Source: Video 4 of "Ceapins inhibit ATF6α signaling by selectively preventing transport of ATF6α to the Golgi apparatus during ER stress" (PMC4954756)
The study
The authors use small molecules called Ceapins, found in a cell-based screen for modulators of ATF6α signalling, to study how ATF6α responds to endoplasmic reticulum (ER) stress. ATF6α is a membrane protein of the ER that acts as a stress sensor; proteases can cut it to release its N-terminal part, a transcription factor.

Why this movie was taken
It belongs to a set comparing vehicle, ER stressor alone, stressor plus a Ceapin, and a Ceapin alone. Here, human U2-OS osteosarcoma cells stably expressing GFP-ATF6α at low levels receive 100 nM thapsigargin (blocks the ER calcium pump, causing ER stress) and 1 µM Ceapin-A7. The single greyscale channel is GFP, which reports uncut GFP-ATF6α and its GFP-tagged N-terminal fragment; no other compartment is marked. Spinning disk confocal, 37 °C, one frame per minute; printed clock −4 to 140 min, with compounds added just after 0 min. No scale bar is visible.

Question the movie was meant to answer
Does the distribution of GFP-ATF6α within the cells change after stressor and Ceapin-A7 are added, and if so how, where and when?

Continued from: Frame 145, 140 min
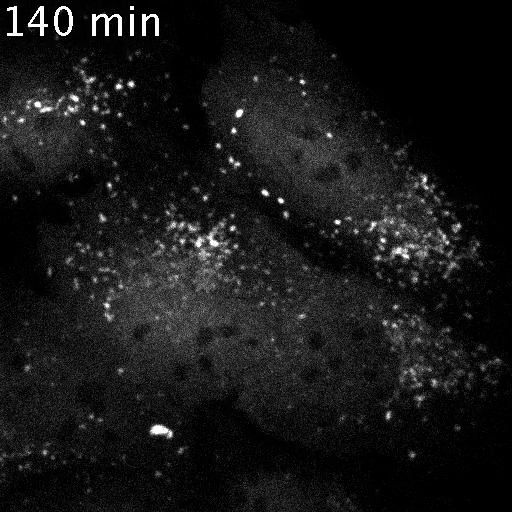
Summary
ATF6α is an ER-resident stress sensor. From other work, stress sends it to the Golgi, where proteases free a fragment that enters the nucleus and induces chaperone genes.

Before addition (−4 to 0 min), GFP-ATF6α filled the ER and faintly outlined several nuclei. It was still diffuse at 4 min after thapsigargin and Ceapin-A7. By 5 min fine foci appeared in all clearly expressing cells, and by 8 to 10 min these were brighter while the ER haze and nuclear rims faded, so existing protein was probably recruited. The foci strengthened more slowly until about 30 min and persisted to 140 min. In the central cell they drew in from most of the cytoplasm to a granular group beside the nucleus by about 47 min. The bodies carrying them gathered, lined up and separated repeatedly. Some haze remained, suggesting an ER pool. No clear Golgi-like ribbon formed. The upper-right nucleus dimmed at first, then slowly brightened above its cytoplasm from about 75 min. Later work, showing that Ceapins tether ATF6α to peroxisomal ABCD3 while it stays in the ER (PMC6588346), would explain the retention.

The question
Yes: GFP-ATF6α gathers from a diffuse ER pattern into scattered cytoplasmic foci within about five minutes and remains in foci for over two hours. The change itself is clear, from the diffuse frames at −4 to 4 min, the first foci at 5 to 10 min, and their persistence at 33, 61, 121 and 140 min.

This movie alone cannot assign cause, but the companion movies help. Ceapin-A7 without stressor gives foci at the same 5 min, so stress is not required. Thapsigargin alone gives no early foci; sensor instead forms compact juxtanuclear patches by about 24 to 30 min, and nuclei lose their rims and stand out by about 50 to 60 min. The missing patches here therefore support a Ceapin-A7 block before the Golgi. Without markers the movie cannot identify the foci, exclude a little Golgi arrival, or say what the late nuclear signal is.

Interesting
1. Foci appear in all clearly expressing cells between 4 and 5 min, with or without stressor. Such synchrony suggests that Ceapin-A7 captures existing sensor directly; from other work, Ceapin foci need no new synthesis and are lost when ABCD3 is depleted (PMC6588346). I am confident of the timing, fairly confident of the mechanism. Faster imaging with a peroxisome marker in these cells would test it.

2. Contacts between bodies differ in lifetime. Pairs and rows on the cell border form and part within minutes, while the central clump that gathers at 63 to 65 min is still recognisable past 95 min. This suggests reversible contact between organelles, with some longer-lived crowding, perhaps on microtubules. I am confident of the regrouping but unsure of the carrier. Peroxisome and Golgi markers, with nocodazole, would test it.

3. The upper-right nucleus brightens by about half between half an hour and 137 min and ends brighter than the cytoplasm between foci. Nuclei also brighten with Ceapin-A7 alone, so stress-driven cleavage need not be the cause. Leakage of some cleaved fragment, basal soluble GFP or a change of plane could contribute. I am confident of the rise, not of its source. Z-stacks with a nuclear marker, fragment immunoblots and a site-1 protease inhibitor would separate these.

